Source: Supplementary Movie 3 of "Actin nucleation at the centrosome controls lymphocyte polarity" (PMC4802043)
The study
The authors use a mouse B-lymphoma cell line (IIA1.6) to ask how proteins at the centrosome, including actin regulators, bear on lymphocyte polarity. Cells are stimulated with 3-µm latex beads coated with a ligand that engages the B-cell antigen receptor (BCR-ligand+), or with control beads that do not engage it (BCR-ligand-).

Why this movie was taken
It follows F-actin in living cells after beads are added. Cells co-express eGFP-Centrin1 (green, centrosome marker) and Utrophin-RFP (red, F-actin probe). Top row: BCR-ligand- beads; bottom row: BCR-ligand+ beads. Left: grey images that appear to be transmitted light; right: green and red fluorescence. Spinning disk confocal, 60x objective, z-stacks with 1 µm spacing, every 5 min; the focal plane of the centrosome is shown (a companion movie shows another plane of the same cells). Printed clock from -5 to 30 min, stimulation at 0 min; 8 frames. Scale bar 3 µm.

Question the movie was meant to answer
Does the F-actin signal at the centrosome change over time after bead stimulation, and does this differ between the two bead types?

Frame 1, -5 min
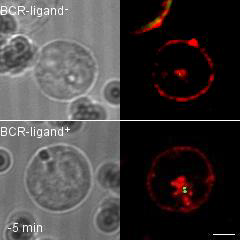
These B-lymphoma cells each have two main pools of F-actin: a cortical shell under the plasma membrane, and a second pool around the centrosome, the centriole-based organizer of microtubules. In other work, B cells that bind surface-tethered antigen through the BCR remodel cortical actin and bring the centrosome to the contact site, the immune synapse, where lysosomes are delivered to help extract antigen. Isolated centrosomes can also nucleate actin through Arp2/3, so the centrosomal pool could help hold the centrosome in place. The experiment asks whether BCR engagement changes this pool, with non-engaging beads controlling for contact alone.

Before stimulation, both cells are round and have Utrophin-labelled F-actin at the cortex and around Centrin1. In the ligand+ cell, two Centrin1 dots, probably the centriole pair, sit off-centre within a large, irregular actin cloud that extends toward the nearby cortex, while the cortex itself is thin and fairly even. The control cell has a smaller, compact cluster around a faint Centrin1 signal, and a brighter, patchy cortex that thins on one side. The two cells therefore start with different amounts of centrosomal actin, so each is best compared with its own baseline. Bead-sized objects already lie nearby, and a small dark body sits at the ligand+ cell's edge; whether it is a bead or a cell structure is unclear.

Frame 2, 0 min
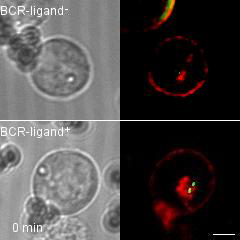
Bead clumps now touch both cells, and the BCR-ligand+ cell already has an actin-rich contact, but BCR engagement has not yet cleared F-actin from the centrosome. The Utrophin-labelled cloud remains dense. It has become more compact, lies mostly to one side of the two Centrin1 dots, and has largely lost its extension toward the cortex; the dots are slightly farther apart. This is probably ordinary rearrangement or a different optical section, since the sampled plane follows the centrosome.

Strong Utrophin signal also appears at the ligand+ bead clump, mostly outside the cell outline in this plane. The bead-level plane of the same cell, in the companion movie, shows the brightest signal where membrane meets beads and only a faint rim on the outer bead and on unattached beads. The signal is therefore mainly synaptic actin, probably membrane rising around the beads, with a small contribution from the beads themselves. The control cell shows no such signal at its bead contact, where its cortex is weak, as it already was beforehand; it keeps its compact cluster beside faint Centrin1.

The small body in the ligand+ cell, now bright-centred, is well under 3 µm and resembles one in the control, so it is probably a cell structure.

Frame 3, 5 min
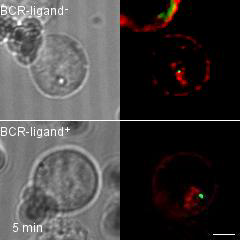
In the BCR-ligand+ cell, the centrosomal actin pool may be starting to thin. The Utrophin-labelled cloud beside Centrin1 is more mottled, somewhat smaller, and has lost more than half of its summed signal since 0 min. If BCR signalling is responsible, less actin nucleation at the centrosome or faster filament turnover could explain it. The evidence is weak because cortical signal away from the beads has also fallen by a third to a half. Bleaching, focus or a cell-wide actin change could therefore account for much of the drop.

The centrosome has not polarized. Centrin1, now a single spot (the centrioles are probably closer together or overlapping in this plane), has moved about 2 µm toward the cortex, taking the beads as 3 µm across, and lies slightly farther from the beads. Only haze marks the bead contact in this plane, but the companion movie's bead-level plane shows very bright actin there. The synapse has strengthened and lies mostly outside this section; it has not dissolved.

The control cell keeps bright actin around a clearer Centrin1 dot, though the cluster is more broken up. Its cortex is patchier here but continuous in the companion plane, so part of that change reflects the section sampled.

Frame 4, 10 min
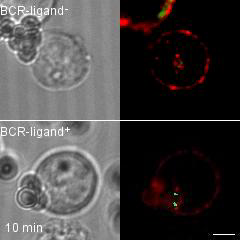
In the BCR-ligand+ cell, the centrosome now lies on the bead side and has lost most of its F-actin. Taking the beads as 3 µm across, the two Centrin1 spots sit roughly 5 µm from the 5-min position, and the distance to the middle of the bead clump has fallen from about 8 to 4.5 µm. Only faint Utrophin haze surrounds them. Signal near the centrosome is roughly a quarter of its 0-min value while the cortex has not dimmed further since 5 min, so general dimming is an unlikely explanation for this step. Some loss came before the move and some accompanies it, so their causal order is unresolved. Less actin nucleation at the centrosome could loosen its tethering and let microtubule motors pull it toward the synapse. Rotation probably contributes: the bead clump has swung about 20° around the cell and the refractile body, if it is the same one, about 45°, both in the centrosome's direction, against about 85° for the centrosome.

Utrophin signal is clearer again at the beads and is intense in the companion movie's bead-level plane, fitting actin-rich membrane gripping them.

The control centrosome stays central. Its actin cluster is smaller and more fragmented in this section, but large and bright in the companion plane, so this is not evidence of loss.

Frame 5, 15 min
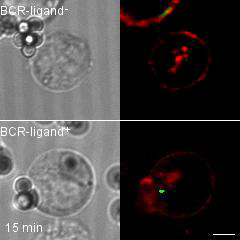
In the BCR-ligand+ cell, the centrosome has closed in on the bead contact, and F-actin is now mostly beside it rather than around it. Centrin1, now a single spot, has moved roughly 2-2.5 µm further within the cell, taking the beads as 3 µm across, and lies just inside the contact. The refractile body turns in the same direction by a similar angle while the beads stay put, so the cell contents may be rotating beneath the synapse. In other work with this cell line, the nucleus rotates as the centrosome reaches the synapse (PMC8863768). Little Utrophin signal surrounds Centrin1, but an irregular actin patch has appeared about 2-5 µm away, deeper in the cytoplasm. This could be displaced centrosomal actin, new assembly or an inward fold of membrane, so the 10-min loss may partly have been relocation or actin out of plane rather than disassembly alone.

Actin forms a bright, uneven crescent against the beads while the remaining cortex stays thin. Unattached beads carry only a faint signal even in the companion movie's bead-level plane, which supports an actin-rich synapse over bead fluorescence.

The control centrosome, though only faintly marked, appears still central. Its actin cluster is larger and brighter than at 10 min, so bead contact alone has not produced sustained depletion.

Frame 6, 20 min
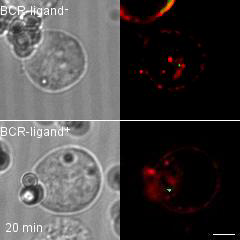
The BCR-ligand+ cell is now holding its polarized state rather than moving further toward it. Centrin1 keeps its place just inside the bead contact, moving less than about 1 µm once the drift of the whole cell is allowed for. Its centrosome remains poor in F-actin compared with baseline, but not bare: the Utrophin-labelled patch is smaller and dimmer and lies about 2 µm away, with fainter actin scattered through the synapse-side cytoplasm. Total signal around the centrosome is unchanged from 15 min, and the companion movie's plane of the same cell shows a chain of actin puncta alongside this position. The patch has therefore more likely spread or left the section than been lost. Strong actin persists against the beads, and the cell tapers toward them, consistent with sustained pulling or adhesion at the synapse.

In the control cell, the bead clump presses on a wider stretch of membrane without visible actin recruitment, which strengthens the case that the synaptic actin depends on ligand. Its cortex is fainter and punctate in this section, though a dim ring is more continuous in the companion plane. Its central cluster is more fragmented, yet distinct actin still abuts Centrin1, and the centrosome stays central.

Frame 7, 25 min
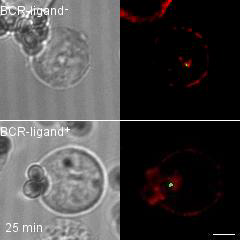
The BCR-ligand+ centrosome is still coupled to the synapse, but its F-actin depletion now looks partial rather than settled. The bead pair slides about 1.5-2 µm along the cell surface, taking the beads as 3 µm across, and Centrin1 shifts a similar distance and direction, staying just inside the contact. This fits microtubules linking the centrosome to the synapse, although cell rotation could carry both. A broad, diffuse Utrophin patch now directly abuts Centrin1 on its inner side, still dimmer than the dense baseline cloud. Signal within about 1 µm of Centrin1 has risen, while the total in the surrounding cytoplasm has not. Actin has therefore probably shifted closer to the centrosome, or the section now cuts the patch differently; net regrowth is not shown. The earlier loss is better read as thinning and rearrangement than lasting clearance. Synaptic actin forms separate lobes around the beads, as expected if membrane is wrapping them.

The control centrosome stays central, with a smaller but distinct actin cluster on Centrin1. Its cortical actin is strongest away from the beads, so contact alone still recruits none. The shrinking control cluster makes the centrosomal difference less clear-cut than the difference in polarity.

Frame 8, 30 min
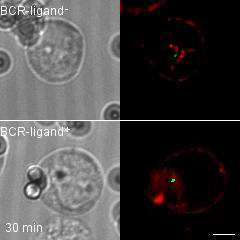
By 30 min the BCR-ligand+ cell keeps its centrosome at the synapse, with no return of the dense actin cloud. Centrin1 shifts only about 0.6 µm and stays just inside the bead contact. Utrophin signal here is now a broad haze continuous with the synapse, extending through the cytoplasm beside a curved boundary, probably the nuclear envelope. Near the centrosome it totals roughly a third of baseline. This haze may be dispersed filaments, but unbound probe in cytoplasm squeezed between nucleus and beads would look similar. Synaptic actin has changed from separate lobes to haze plus one bright focus at the edge of one bead, perhaps membrane gripping it.

The control centrosome stays central, surrounded by more spread-out, branching actin fragments, with no clear enrichment at the beads. Its actin within about 3 µm of Centrin1 is close to its starting amount after falling and rising, although its cortex has dimmed strongly, so general dimming does not erase a centrosomal pool. BCR engagement accompanies loss of the dense cloud and stable polarization; one cell per condition cannot establish causation.

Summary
In these B-lymphoma cells, F-actin forms a cortex and a separate pool around the centrosome, which may help tether that organelle until antigen recognition. At -5 min both cells had both pools; the BCR-ligand+ cell had the larger centrosomal cloud and the dimmer cortex. Its cloud was still dense at 0 min, when an actin-rich bead contact was already present. At 5 min the cloud had lost more than half its signal, but the cortex had dimmed too and the centrosome lay slightly farther from the beads. By 10 min only about a quarter of the cloud signal remained and the centrosome had moved about 5 µm to the bead side (beads taken as 3 µm). By 15 min it lay just inside the contact and stayed there, shifting about 1.5 µm when the beads slid at 25 min. A separate actin patch appeared at 15 min and was smaller at 20 min; diffuse signal then lay around Centrin1 at 25-30 min. Synaptic actin went from crescent to lobes to one bright focus. The control centrosome stayed central, its actin fragmenting and regrowing, with no lasting enrichment at the beads.

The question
Partly. In the BCR-ligand+ cell, centrosomal F-actin changes: the dense cloud at -5 and 0 min dims at 5 min, is mostly lost by 10 min and stays near a third of baseline or less through 30 min. The later patch and haze (15-30 min) mean that thinning and rearrangement describe this better than complete clearance. In the control, actin fluctuates with time and section, but discrete structures remain near the centrosome in every frame, and the amount at 30 min is close to the start although the cortex dims strongly. The two bead types therefore differ here in the direction expected if BCR engagement depletes centrosomal actin. The strength of that conclusion is limited by one cell per condition, unequal baselines, single planes and cortical dimming in both cells. The movie does not show that actin loss causes polarization.

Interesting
First, the cloud's raw signal falls most between 0 and 5 min, before the centrosome approaches the beads. Allowing for cortical dimming moves much of the loss to 5-10 min, when it makes most of that approach. Loss of an actin tether could release the centrosome to microtubule motors, but the order is uncertain. A refractile body turns in the same direction as the centrosome from 5 to 15 min, so rotation of the cell or its contents may carry part of the travel; in other work the nucleus rotates as the centrosome polarizes (PMC8863768). Imaging whole volumes every 10-20 s with a nuclear marker would give the order and the rotation, and forcing actin nucleation at the centrosome would test the tether.

Second, an actin patch lay 2-5 µm from the centrosome at 15 min, and diffuse signal later ran along a probable nuclear edge. Centrosomal actin may relocate rather than only disassemble. Confidence is low, since new assembly, a membrane fold or unbound probe would look similar. Photoconverting actin at the centrosome and co-imaging a free cytosolic fluorophore and a membrane dye would separate these.

Third, control centrosomal actin repeatedly changed shape, suggesting continual turnover without BCR engagement. Confidence is low to moderate, because the companion plane of the same cell looks different at the same times, so section choice contributes. Photobleaching recovery, with and without Arp2/3 inhibition, would measure it.

